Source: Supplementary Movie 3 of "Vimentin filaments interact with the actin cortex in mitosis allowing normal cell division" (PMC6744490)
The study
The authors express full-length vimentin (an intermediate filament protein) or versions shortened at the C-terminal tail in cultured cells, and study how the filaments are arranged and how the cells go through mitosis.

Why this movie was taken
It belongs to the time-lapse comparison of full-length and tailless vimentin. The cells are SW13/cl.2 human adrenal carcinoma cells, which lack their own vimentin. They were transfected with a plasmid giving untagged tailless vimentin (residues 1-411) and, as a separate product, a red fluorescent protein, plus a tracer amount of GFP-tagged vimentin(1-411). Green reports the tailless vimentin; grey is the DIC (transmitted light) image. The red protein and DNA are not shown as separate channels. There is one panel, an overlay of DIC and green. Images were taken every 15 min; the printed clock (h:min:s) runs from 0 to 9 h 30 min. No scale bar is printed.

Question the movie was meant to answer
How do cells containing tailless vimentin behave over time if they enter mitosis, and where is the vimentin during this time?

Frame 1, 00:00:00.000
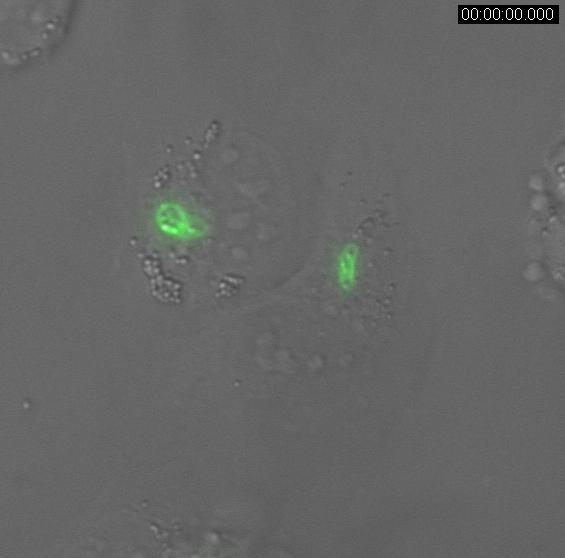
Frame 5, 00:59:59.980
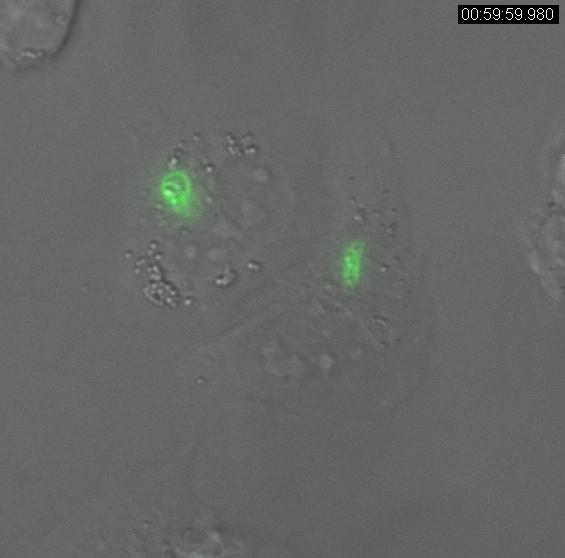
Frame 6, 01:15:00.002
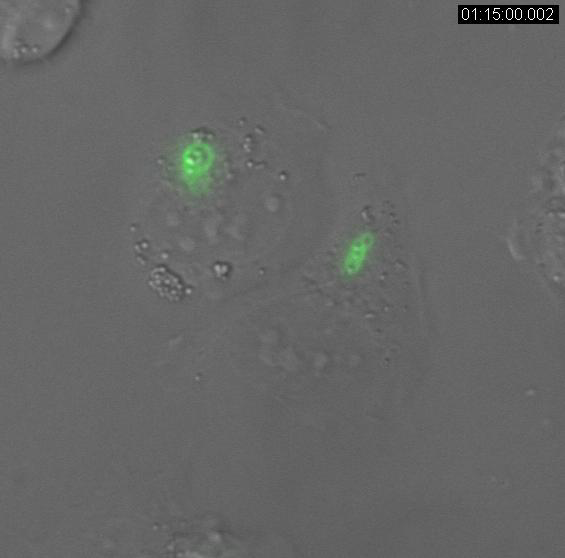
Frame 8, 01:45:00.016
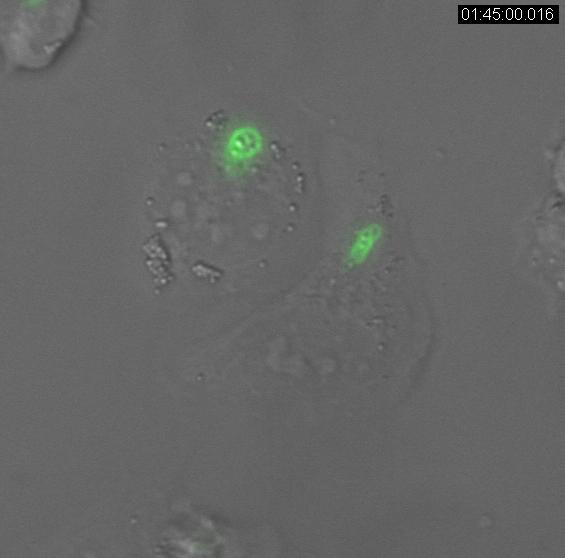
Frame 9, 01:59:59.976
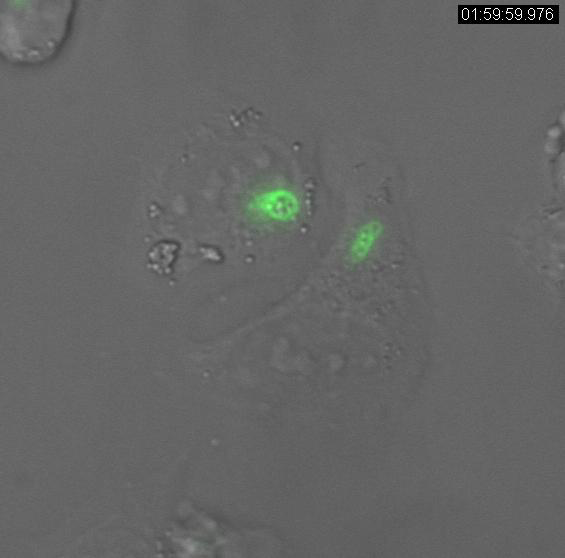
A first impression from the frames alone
The tailless vimentin body makes nearly one full clockwise circuit, and the circuit continues through mitotic entry. Seen: the body starts on the side of the nucleus away from the neighbour. It moves clockwise in nearly every step until 02:15, stays on that course after rounding, and by 04:15-04:30 is back near its starting side. The sense of travel therefore persists although the nucleoli disappear and the cell changes from flat to spherical between 02:00 and 02:45. Known: dynein and microtubules can turn interphase nuclei, and cortical dynein can turn spindles. Inference: one persistent torque, such as a centrosome-linked microtubule array or a chiral cortex, may drive both phases, with the compact vimentin reporting it. The notes treat nuclear rotation and later mitotic drift as separate events.

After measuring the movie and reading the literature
Vimentin lump circles with nucleus, then stalls, reverses
In one cell, a clump of tailless vimentin travelled about 280 degrees clockwise around the nucleus before the cell rounded up to divide, with the nucleus visibly turning alongside for the first half of that path, but after rounding the clump stalled, made one clockwise move and went back, so one lasting turning force is not shown.

The tests that would settle a shared torque cannot be run here: there is no centrosome, microtubule or actin label, no 3D, and no drug. The test that could be run, direction after rounding, came out against it.

Seen in one cell: a looped clump of tailless vimentin travels 284±11 degrees clockwise around the nucleus in 2 h 15 min. A fixed centre gives 287, so the path is not a centroid artefact. Eight of nine steps are clockwise and one is flat. In frames 1-8 the nucleoli turn 125 degrees by image registration while the clump moves 133. A granule cluster at lower left stays put. The simplest reading is nuclear rotation with a passenger. Docking is inferred; the paper's text places these bundles in nuclear invaginations.

Several measurements strain that reading. At frames 8-10 the clump jumps about 75 degrees twice. The best nuclear match for the first jump is -10 degrees, and for the second +130, both weak. Co-rotation is therefore unproved over the larger half of the circuit, where the clump may have slid over the nucleus. The clump's long axis turns less than its orbit, 94 against 133 degrees over frames 1-8. In Movie 4 axis and orbit appear to turn opposite ways.

After rounding the clump gains about 19 degrees in 90 minutes, makes one clockwise move that brings it near its starting angle, then reverses by about 190 degrees just after the first reader's window. Steps over frames 10-19 show no significant direction (6 of 9 clockwise, P=0.19), against P=0.004 for frames 1-10. The late signal is dim, defocused and near the projected centre, so the reversal is itself weak evidence. A lasting torque is unlikely (0.06), not excluded.

None of the two testable movies keeps one sense through rounding: Movie 4 reverses, Movie 8 dithers and stops (centres by eye). Three more opened movies were not measurable this way, and the full-length controls were not opened. One counter-hint remains: the neighbour's vimentin rod also turned clockwise, about 155 degrees.

The text and supplements searched do not mention rotation, and Fig. 2a starts after about half of the circuit. Figs 1 and 3, fixed cells of the same construct, were not viewed. The nearest opened paper shows clockwise nuclear rotation in Caco-2 cells driven by actomyosin (PMC12387757). What is left is a single-cell example of a familiar behaviour, with an unresolved quick move before rounding; the motor is unknown.

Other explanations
1. One torque through mitotic entry (first reader). For: same net sign in frames 10-19; return to starting angle. Against: P=0.19, stall, about 190 deg reversal, 0 of 2 other movies. The late data are too poor to exclude it. About 0.06.
2. Separate late-prophase repositioning at frames 8-10: the body moved over the nucleus, perhaps with a centrosome. For: best nuclear match at 8-9 is -10 deg while the body moved +75. Against: that match is weak; fixed images show bundles largely unconnected to interphase microtubules. About 0.35 for this stretch; compatible with (a) earlier.
3. Chiral actomyosin swirl as in Caco-2. For: clockwise as displayed, some upper granules appear to shift the same way (by eye); the neighbour's rod also turns clockwise, about 155 deg over frames 1-26, mainly after frame 14. Against: lower-left granules stay; Movie 4 orbits anticlockwise; image handedness unverified. About 0.15.
4. Drift or centroid artefact: rejected for the early path (fixed centre). Aliasing at 15 min: unlikely at frames 1-8 (steps 40 deg or less), not excluded at 8-10.

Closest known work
Nearest: PMC12387757 (passages opened): nuclei of single Caco-2 cells rotate clockwise with cytoplasmic circulation driven by actomyosin. Same: clockwise nuclear rotation in a carcinoma-derived cell. Differs: no vimentin body; no passage on mitotic entry seen. New here: only one SW13 cell with a vimentin body orbiting as its nucleus turns.
PMC2850381 (passages opened): dynein and kinesin-1 at nuclear pores position nucleus and centrosomes before envelope breakdown, with no role found for vimentin; displacement, not rotation.
PMC7262599 (passages opened): spindle rotation between envelope breakdown and metaphase.
PMC1750924 (abstract only): aggresomes inherited by one daughter.
From memory, not found in the searches: dynein-driven interphase nuclear rotation with vimentin as a brake.

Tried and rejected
Needed but not run: 1-2 min 3D imaging; centrosome, microtubule, actin and lamin labels; dynein, nocodazole and actomyosin inhibition (none in these movies); full-length Movies 1-2 as control (not opened; call limit reached). Run: fixed-centre control (artefact rejected); nuclear registration (works in frames 1-8, fails 8-10); directionality test (frames 1-10 P=0.004, frames 10-19 P=0.19); whole-cell rotation (rejected by the stationary granule clump); shared chirality with the neighbour's rod (same sense, attachment unknown).

